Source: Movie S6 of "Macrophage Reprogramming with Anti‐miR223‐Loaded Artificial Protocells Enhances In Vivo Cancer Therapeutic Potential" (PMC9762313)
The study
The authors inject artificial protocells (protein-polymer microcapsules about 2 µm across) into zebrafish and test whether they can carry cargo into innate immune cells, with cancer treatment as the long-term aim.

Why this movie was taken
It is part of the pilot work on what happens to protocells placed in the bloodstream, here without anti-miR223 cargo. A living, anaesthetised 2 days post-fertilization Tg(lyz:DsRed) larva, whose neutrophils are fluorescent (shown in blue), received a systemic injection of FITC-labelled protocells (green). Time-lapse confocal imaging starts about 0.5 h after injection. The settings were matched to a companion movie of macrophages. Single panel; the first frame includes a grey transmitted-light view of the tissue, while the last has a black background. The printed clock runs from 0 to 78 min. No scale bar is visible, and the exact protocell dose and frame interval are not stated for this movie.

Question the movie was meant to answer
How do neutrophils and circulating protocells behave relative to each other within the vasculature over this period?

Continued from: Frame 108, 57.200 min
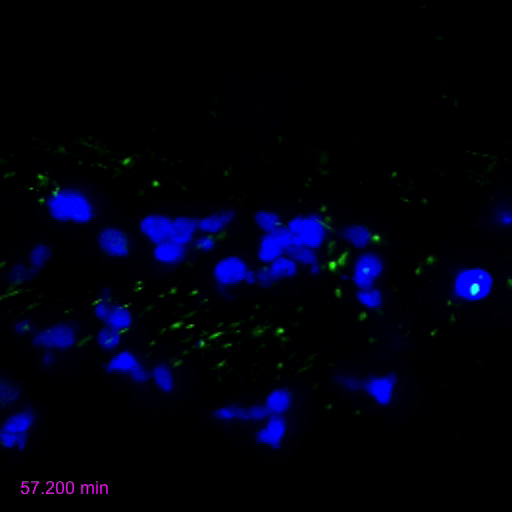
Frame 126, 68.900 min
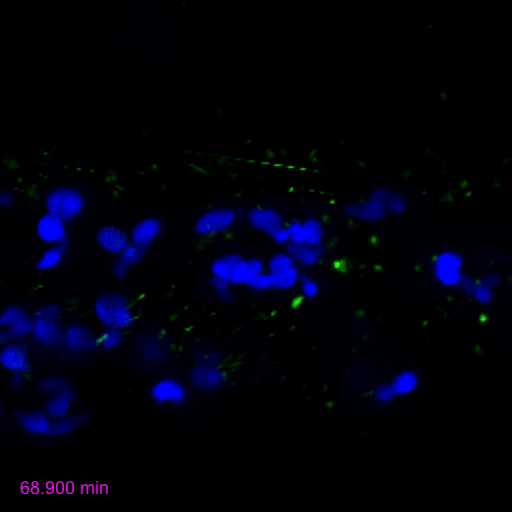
Both uptake candidates lose support, as neutrophils keep moving through the niche without visibly taking protocells along. The far-end neutrophil enclosed bright FITC at 57.20 min, but what appears to be the same cell lacks it one step later, so a protocell passing over it is the likeliest reading. The compact neutrophil near the fixed cluster keeps its spot until about 58.50 min. As it then shifts toward mid-tissue, a compact spot emerges at its opposite edge from 59.15 min and lies bare there by 61.10 min, while no clear signal travels with the cell. Neutrophil signal then overlaps the fixed deposit from 61.75 to 63.05 min and fades from view by 65.00 min, leaving that deposit bare and undiminished. An unlabelled phagocyte or endothelium probably holds it.

The mid-tissue trio beside the artery disperses, one member apparently crawling to a round neighbour. Below the channel, the chained neutrophils stretch, and some probably migrate along the niche.

An arterial neutrophil seen only at 59.15 min, and large channel cells that differ between 63.05 and 64.35 min, indicate transit. Protocell dashes still trace both vessels, so some remain in circulation about 100 minutes after injection.

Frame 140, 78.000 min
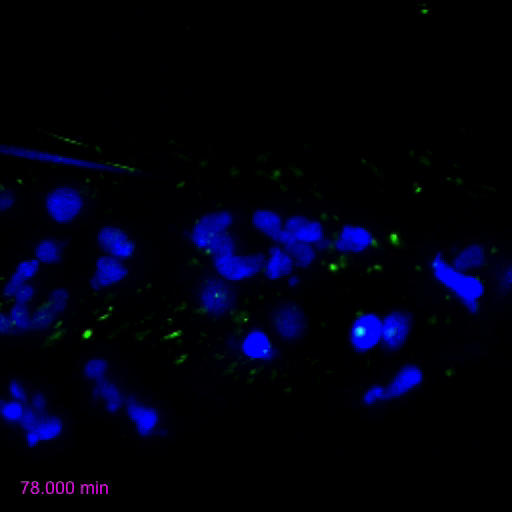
Neutrophils still crawl among protocells without clearly collecting them. One leaves the venous channel's edge, stretching across the flow by 73.45 min and gathering beneath a tissue neighbour by 78.000 min, which requires active migration. From the mid-tissue group, another advances between the persistent fixed deposit and one that appeared by 72.15 min; both remain outside it.

At the far end, bright FITC beside a neutrophil overlaps it at 74.75 min and lies outside again at 76.70 min. By 78.000 min it is gone, and the now elongated cell lacks it, so contact was probably transient.

Circulation continues: a neutrophil and protocells streak along the artery together. A large channel neutrophil seen only at 76.70 min carries slanted FITC stripes that fit passing particles. The compact spot inside a newly arrived round cell at 78.000 min looks more like engulfed cargo, but the movie ends before it can be followed.

Overall, neutrophils and protocells share the vessels for 78 minutes with frequent contact; stable capture appears uncommon and uptake remains unproven. Unlabelled macrophages or endothelium probably hold most retained protocells.

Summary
The field is probably the caudal haematopoietic tissue, where neutrophils live between an artery and slow venous channels. Two neutrophil populations behave differently. Circulating cells appear and vanish within one time step, and one streaks along the artery at 78.000 min. Niche neutrophils crawl over minutes, pushing out processes and pouring their bodies through narrow necks (5.200, 24.050 min), probably by actomyosin-driven motility. They meet and separate repeatedly, forming temporary groups below the channel (18–33 min). By the end, most niche neutrophils have dimmed to roughly 60% of the display maximum, probably by bleaching, while cells newly in the channel still saturate it. This fits long residence for the first group and fresh arrival for the second.

Protocells also follow two courses. Many circulate as flow-aligned dashes from 0.000 min, and some still do so at 78.000 min. Bright signals in the artery band fall by about two thirds and those in the channel by about two fifths, through clearance, focus drift or both. Others form compact deposits that hold their places for tens of minutes, mostly without neutrophil signal. A mid-tissue cluster brightens at about 25 min, gains more at 53.950 min and stays largely in place. Neutrophils approach, overlap and leave these deposits without visibly emptying them (28–51 min). Endothelium or unlabelled macrophages probably hold most of them.

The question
The movie answers this partly. Neutrophils and protocells share the vessels throughout (0.000, 24.050, 78.000 min), and close encounters are frequent but do not lead to clear capture. Deposits stayed behind as neutrophils left at 18.200–20.800 and 50.700 min, and a promising spot was left bare at 33.800 min. The two longest overlaps, each about 16–17 minutes, involve spots already lying uncovered in place before a neutrophil moved over them. The first was uncovered again at 26.000 min; at the second, a spot emerged at the departing cell's edge from 59.150 min. One fixed spot did disappear as a neutrophil's body crossed it (8.450–9.100 min), but pickup, dislodging and loss of focus look alike. Round neutrophils at 57.200 and 78.000 min enclose bright spots; the first signal lasted one time point and the second cannot be followed. No protocell was clearly carried away by a crawling neutrophil, so efficient capture is not evident. Rare uptake remains possible, because these views cannot separate internalisation from overlap and circulating cells leave too quickly to track.

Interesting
1. Compact protocell deposits gather or drift without neutrophil signal (20.800, 24.700–25.350, 53.950 min). In the matched macrophage movie, labelled macrophages hold several spots from the start and dense groups of them by 52 min, although many stationary spots there also lie off macrophages. Scavenger endothelial cells of the caudal vein clear nanoparticles through Stabilin-2 (PMC9665412), but these protocells are far larger. I am fairly confident that macrophages hold part of the deposits, less so about endothelium. Imaging macrophage and endothelial reporters together, then depleting macrophages or blocking stabilin receptors, would test this.

2. Larval neutrophils can engulf injected bacteria quickly (PMC3764221), and a 24 h reconstruction from this study shows protocells within one neutrophil, yet crawling cells here pass retained protocells by. Protocells may lack the cues that trigger neutrophil phagocytosis, or may already be shielded inside other cells. Slow uptake, or uptake by circulating cells elsewhere, is also possible. Confidence is low. Opsonised protocells, an acid-sensitive protocell dye, macrophage depletion and fast volumetric imaging over a day would separate these.

3. Niche neutrophils repeatedly gather and disperse below the channel. Passing chemical signals or simply shared tissue paths could cause this. The movement is clear, but signalling is a guess. Longer tracking in uninjected and buffer-injected larvae, with and without inhibition of leukotriene B4 signalling, would separate these possibilities.

